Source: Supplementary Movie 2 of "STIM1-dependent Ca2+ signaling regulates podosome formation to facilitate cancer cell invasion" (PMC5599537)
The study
The authors ask whether calcium signalling that depends on STIM1, a calcium sensor of the endoplasmic reticulum that activates store-operated calcium entry, has a role in podosomes, actin-rich structures on the underside of cells. They use siRNA against STIM1 and live imaging. In some cells podosome dots can organise into ring-like podosome rosettes.

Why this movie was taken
It is one of two movies made to compare control and STIM1-siRNA cells. The files do not say which is which; from the order in the text this one is probably the STIM1-siRNA condition, but that is unsure. v-Src-transformed mouse embryonic fibroblasts stably expressing GFP-actin (shown in grey; reports actin) were grown on fibronectin-coated glass and filmed at 37 °C by deconvolution microscopy. Single panel. Images were captured every 1 min for 2 h, but this file has only 13 frames and no clock, so its frame interval is unknown. Scale bar 20 µm.

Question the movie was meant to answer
How do actin structures, in particular any podosome rosettes, change over time in these cells?

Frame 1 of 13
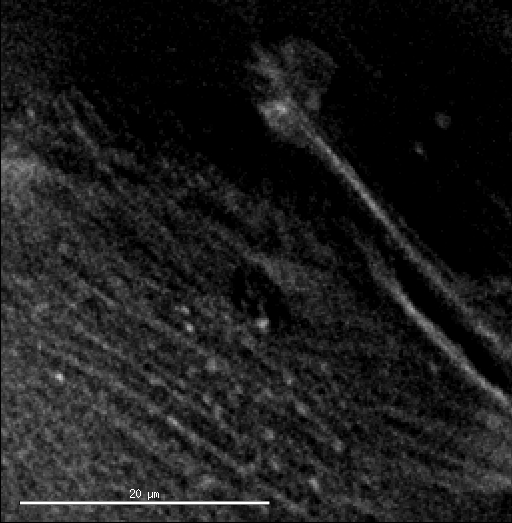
The actin cytoskeleton of these v-Src-transformed fibroblasts can be built in two competing ways, and at the start the cell filling most of the field favours stress fibres over podosome rosettes. GFP-actin lies in long, roughly parallel bundles across its underside, an arrangement that usually means myosin-driven tension between adhesions, and a thicker cable reinforces the edge facing the neighbouring process. That process, a slender actin-rich extension, ends in a ruffled, fan-shaped tip, probably a small lamella spread on fibronectin, although one frame cannot show whether it is advancing or retracting.

In other Src-transformed cells, active Src phosphorylates adhesion and scaffold proteins, stress fibres give way to Arp2/3-built actin cores, and these cores can cluster into rings that degrade matrix. STIM1 senses falling calcium in the endoplasmic reticulum and opens Orai channels at the plasma membrane; the experiment asks whether that calcium entry supports podosomes and rosettes.

No rosette is visible here. Scattered actin dots, roughly 1 µm or less across, lie among and along the fibres; they could be single podosomes, but also actin on vesicles or fibre nodes. A missing rosette says little about STIM1: only about 30% of Src-transformed NIH3T3 cells show rosettes at a given moment even without knockdown [PMC5765046].

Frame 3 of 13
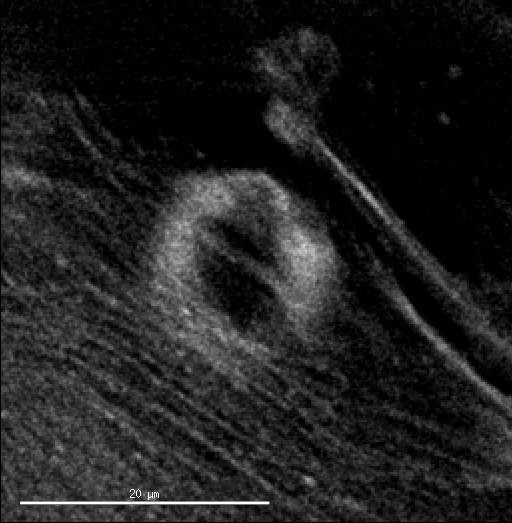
The cell now builds a large ring of actin about 15 µm across, probably a podosome rosette, while keeping its stress fibres. Assembly starts locally: in frame 2 actin gathers as a patch near the cell edge and a curved band beside a small actin-poor gap already present in frame 1. By frame 3 a band 3–4 µm wide encircles a larger actin-poor centre. Brightening on several sides with no visible streaming of dots suggests new polymerisation, probably Src-driven Arp2/3 branching, rather than gathering of existing podosomes. The place and size fit a new rosette: in Src-transformed fibroblasts rosettes measure 5–20 µm and arise mostly within 5 µm of the cell edge [PMC5765046].

Fibres still cross the centre and run through the band on the cell-body side, so tension bundles and the ring coexist, perhaps at slightly different heights. The band is diffuse, without resolved podosome cores, so a circular dorsal ruffle remains possible; such ruffles also start at one spot and spread as a ring [PMC5481797].

Whichever condition this is, the cell can start a ring; if it is the knockdown, reduced STIM1 might affect the ring's stability instead.

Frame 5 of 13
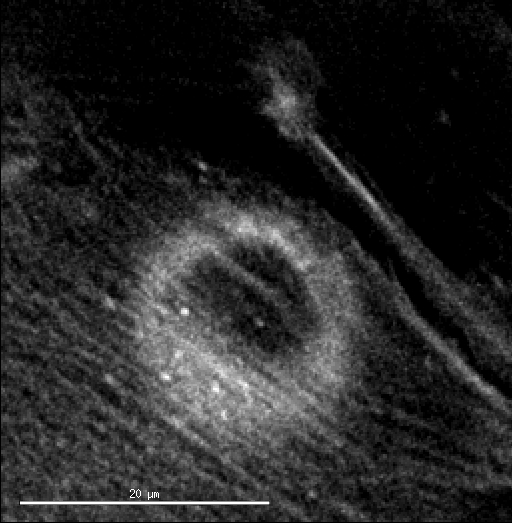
The cell expands the actin ring and moves it inward, apparently by building actin at one rim and dismantling it at another. Its outer diameter grows from about 15 to 18–19 µm and the actin-poor centre becomes rounder and wider. The side that touched the cell margin withdraws by 2–3 µm while the cell-body side spreads into a broad band. A bright actin dot stays put as the band passes it, ending near the inner rim. So the ring is not sliding as a solid object. Local polymerisation ahead and disassembly behind, probably Arp2/3 and cofilin, fit better.

The clearing centre also loses older actin. By frame 4, where actin lay in the first frame, GFP-actin has dropped by about 70%, and only one clear fibre still crosses.

In v-Src fibroblasts, rosettes expand this way, with new invadosomes at the outer rim and older ones dissolving at the inner rim [PMC3857171]. Circular dorsal ruffles, however, also strip stress fibres and cortical actin from their interiors [PMC5481797], so a rosette, an expanding ruffle and a basal actin wave all remain possible. Several compact dots now sit in the broad side; they may be podosome cores or actin-coated vesicles. The neighbouring process's fan has narrowed, suggesting its lamella is partly retracting.

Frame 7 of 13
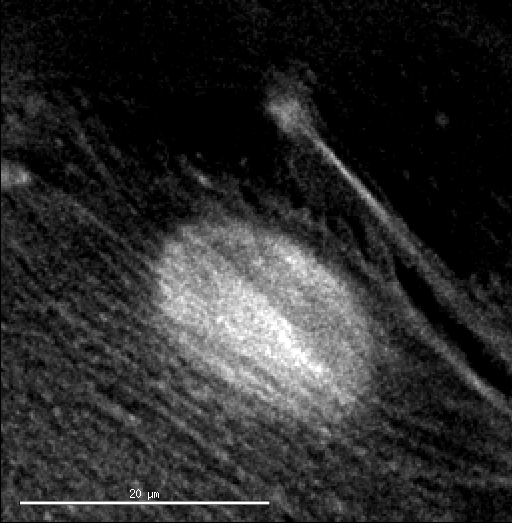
The actin ring reverses direction and closes on its own centre. The actin-poor core narrows from about 8 to 4 µm across in frame 6, mostly along its short axis, and by frame 7 actin fills it. The outer border withdraws by 2–3 µm on the cell-body side but barely moves toward the margin, leaving a dense oval, brightest along a central streak parallel to the stress fibres. GFP-actin in the former core rises several-fold while the structure as a whole loses none, so the closure is mainly new actin built inside the ring, with disassembly along one outer side; myosin contraction along the fibres could help.

The closure does not settle what the ring is. Circular dorsal ruffles typically expand, reverse and contract, then form macropinosomes [PMC5481797], but a rosette can also end this way: in the paper's companion movie a ring about 11 µm across likewise narrows its centre to a filled disc. A collapsing rosette, dorsal ruffle or basal wave all remain possible, and no vesicle uptake is visible. The compact dots have gone from the band, so they were not lasting podosome cores.

The neighbouring process's fan shrinks to a knob, while faint actin strands enter the gap between the cells, probably a thin new lamella.

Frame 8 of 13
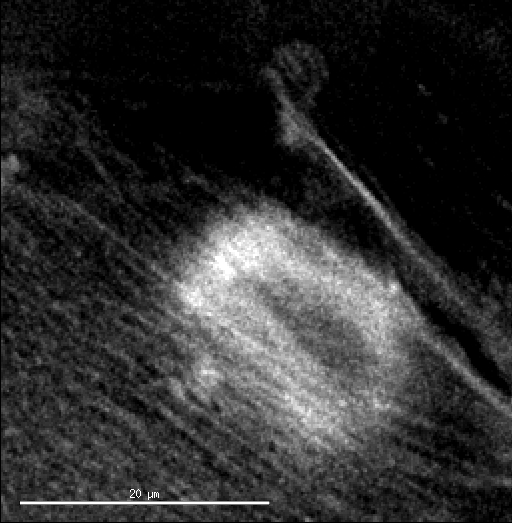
The actin ring partly reopens and expands again, so the closure was not its end. Actin thins along a slot about 11 µm long and 4–5 µm wide, offset toward the cell margin, while the outer border advances 2–3 µm toward the marginal cable and a similar distance at the end away from the neighbour's tip. The end nearer that tip and the cell-body side hardly move, so the growth is one-sided. The slot keeps about 60% of its frame 7 signal and stays several-fold above its level before the ring, so this is incomplete clearing, unlike the open centre of frames 3–5. Loss inside with gain outside again points to coupled disassembly and new polymerisation.

Such a return fits an excitable or active actin system, in which dense actin probably recruits its own inhibitors. It does not single out a rosette: circular dorsal ruffles in NIH 3T3 cells also expand, contract and re-form repeatedly [PMC4289068], and podosome cores remain unresolved. A small actin cluster sits outside the ring on the cell-body side, either newly built or left behind.

The neighbouring process extends a thin, looped ruffle beyond its knob, while the faint strands between the cells disappear, so that presumed lamella was short-lived.

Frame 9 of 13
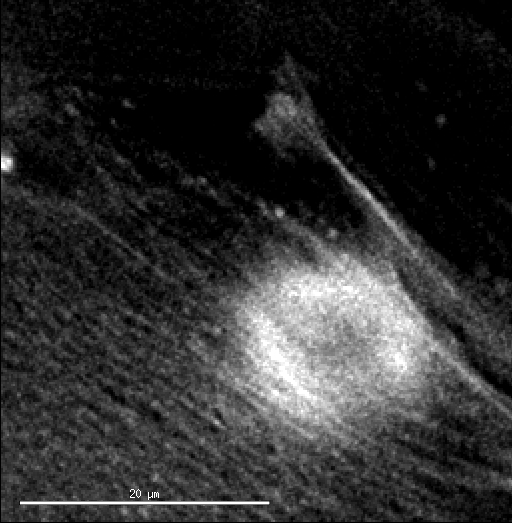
The cell dismantles one end of the actin ring and builds on the opposite side, so the structure shifts along the stress fibres and becomes rounder. The end farthest along the margin toward the neighbour's tip withdraws about 5 µm, while the border facing the marginal cable farther along advances only 1–2 µm. The slot-like centre shortens to a faint patch about 5 µm wide, so the outward expansion in frame 8 did not last.

Stress fibres remain in the vacated area, so ring actin turns over without taking the tension bundles with it. GFP-actin strengthens in a streak along fibres on the cell-body side, perhaps because fibres guide polymerisation or compact the band by myosin pull. Repeated remodelling still fits a basal wave or unstable rosette; the diffuse band shows no clear podosome cores. Sparse sampling may hide whole cycles, so the excitable-system idea stays tentative.

The small outlying actin cluster fades. The neighbouring process loses its looped ruffle and its knob respreads into a small fan.

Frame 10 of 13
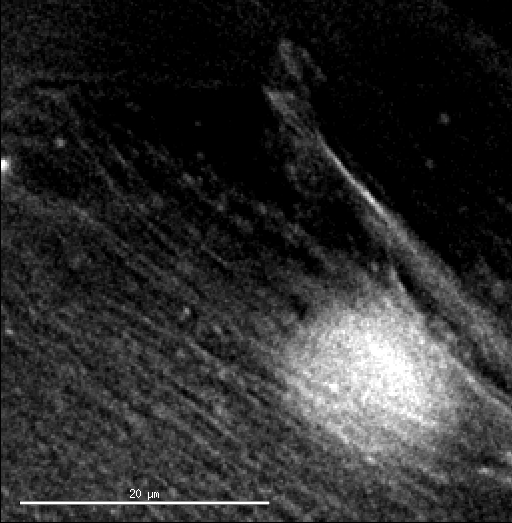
The cell finishes filling the ring's centre and moves the whole structure farther along the stress fibres, away from the neighbour's tip. The faint patch of frame 9, where actin was already returning, is replaced by a dense mass about 14 µm across, now brightest where the clearing met the margin-side band. The trailing borders withdraw by about 4 µm while the opposite side gains about 2 µm, and the structure's total excess GFP-actin falls by about a fifth, so disassembly now outpaces new assembly. The marginal cable and fibres stay put, so this is turnover within the cell, probably new polymerisation in the centre with disassembly behind.

This closure resembles that of frame 7, but it follows only a partial clearing, so it is weak evidence for a repeating cycle. It fits an excitable basal wave or unstable rosette, and equally a recurring dorsal ruffle. The streak along the fibres on the cell-body side has largely dispersed, so any guidance or myosin compaction there was temporary. One compact dot sits in the mass, too little to identify podosomes.

The neighbouring process folds its small fan into a narrow tip and again extends a thin, looped ruffle beyond it.

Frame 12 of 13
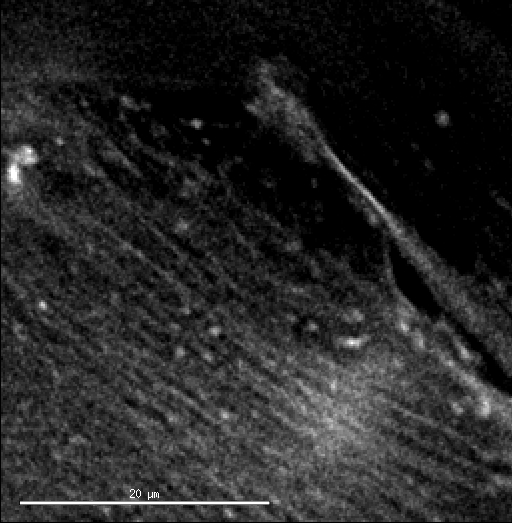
The cell now dismantles the dense actin structure instead of clearing its centre into another ring. The mass persists through frame 11, slightly broader and pressed against the margin. By frame 12 its excess GFP-actin has fallen by about two-thirds, and only a faint patch, roughly 8 µm across, remains on its cell-body side. Stress fibres are as sharp as before, so focus loss is an unlikely explanation. The branched network is probably disassembled by cofilin once polymerisation stops, while the tension bundles survive.

Compact actin spots appear near where the mass was, including a curved bar about 2.5 µm long that faces a second spot across a dark space about 2 µm wide. This looks like actin partly coating a vesicle, possibly a macropinosome, as a collapsing dorsal ruffle would leave [PMC5481797]; podosome remnants are also possible. Similar spots brighten elsewhere in the cell, so the change is not confined to the ring site. The margin pulls back by about 1 µm, widening the gap to the neighbour, and its smooth cable becomes beaded.

This collapse fits an unstable rosette, a spent actin wave or a closing dorsal ruffle. It cannot be attributed to STIM1 loss: the ring in the paper's companion movie also fills to a disc and disappears. Meanwhile, the neighbour's tip respreads into a small fan.

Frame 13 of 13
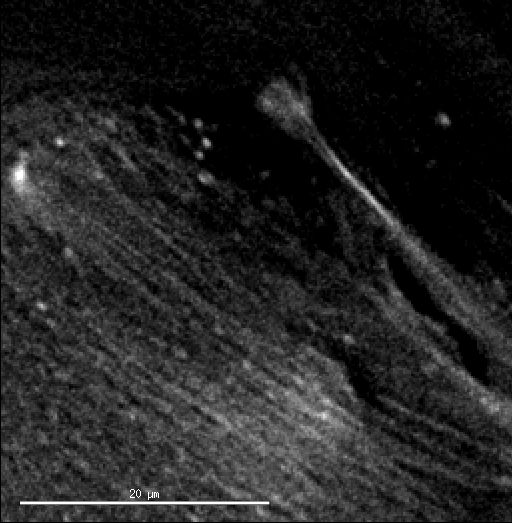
The cell finishes the film without rebuilding the ring, and its stress fibres again dominate the former ring region. Near the former mass, the compact spots and bar of frame 12 have gone except for a small dot where the bar lay and a faint trace of one other spot, so most were short-lived actin assemblies or moving vesicles rather than stable podosomes. The remaining patch on the cell-body side persists, but its GFP-actin now lies along the fibres and ends at a sharper border. Beside it, where the mass had been dense, opens a cleft about 6 µm long and 1–2 µm wide. Its actin signal is lower than at that spot before the ring began, so more than the ring's own actin has gone, possibly through local thinning or lifting of the cell, or a vacuole excluding actin.

The marginal beads give way to a smoother band of fibres, while a small flap withdraws and the gap to the neighbour widens locally to about 2 µm. The neighbour's fan contracts into a rounded knob.

Overall, this cell can assemble and remodel a large actin ring but does not keep it. That fits an unstable rosette, a basal wave or a recurring dorsal ruffle; the companion movie's ring is also transient, so STIM1's part needs known conditions, known frame intervals and more cells.

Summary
Fibroblasts divide actin between tension-bearing stress fibres and fast-turning networks, probably branched by Arp2/3. In other cells Src activity shifts the balance toward podosomes and rosettes. This cell keeps its stress fibres around the ring throughout, while a large actin ring comes and goes. Frame 1 shows fibres, scattered dots and no ring. Actin gathers near the margin in frame 2, encircles an actin-poor centre about 15 µm across its outer edge by frame 3, and widens to 18–19 µm by frame 5, clearing most older actin from its centre except one fibre. The centre fills by frame 7, partly reopens in frame 8, is filling again in frame 9 and is full by frame 10. The mass persists in frame 11, loses about two-thirds of its actin by frame 12 and is not rebuilt in frame 13. Fibres outside and a stationary dot stay put as the ring shifts, so local assembly and disassembly explain its movement better than sliding. The neighbour's tip switches among fan, loop and knob. Real times are unknown; if 13 frames span 2 h, each step is about 10 min.

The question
Partly answered. The movie shows that this cell can form a large actin ring (frames 2–3), expand it (frame 5), fill and partly reopen it (frames 7–8), fill it again (frame 10) and lose it (frames 12–13). Its size and origin near the cell edge fit rosettes of Src-transformed fibroblasts [PMC5765046]. Whether it is a podosome rosette is not settled: the band is diffuse, lasting podosome cores are not resolved, and circular dorsal ruffles also expand, empty their interior of fibres, close inward [PMC5481797] and recur [PMC4289068].

The companion movie, probably the control, shows a smaller ring, about 11 µm across, that grows from a patch, holds an open centre, closes to a disc and vanishes. Forming and losing a ring is therefore common to both. The ring here is larger and shifts more, and it fills without first shrinking to a small disc. One cell each, unmarked conditions and unknown frame intervals do not allow lifetimes to be compared or these differences to be assigned to STIM1, and calcium is not measured. If this is the knockdown, ring formation does not strictly require normal STIM1 levels.

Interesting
The ring fills, partly clears and fills its centre again (frames 5–10). This could mean excitable actin, with self-amplifying assembly followed by delayed inhibition. Confidence is moderate for one fill and partial reopening, and low for a true cycle or its mechanism, because the second clearing is incomplete and sampling is sparse. Full 1-min TIRF imaging of actin with Arp2/3 and cortactin, plus acute Arp2/3 inhibition and a calcium reporter, would test it.

The structure's centre shifts roughly 11 µm between frames 5 and 10, largely along the stress fibres. In Src-transformed 3T3 cells, rosettes that do not divide tend to stay near where they formed [PMC5765046], so such travel is notable. Fibres or their adhesions might guide polymerisation, though the nearby margin could also confine it. Confidence is moderate for the shift and low for guidance. Aligned versus isotropic fibronectin, and mild myosin inhibition, could separate these.

An actin-poor gap lies beside the first assembly site (frame 1), a curved actin bar and a facing spot flank a dark space about 2 µm wide as the mass is lost (frame 12), and a cleft opens there at the end (frame 13). Macropinosomes, vacuoles, local thinning or membrane lifting might precede or follow assembly. Confidence in any link is low. Membrane and fluid-phase dyes with interference reflection and z-stacks would identify the gaps, and also separate basal rings from dorsal ruffles.

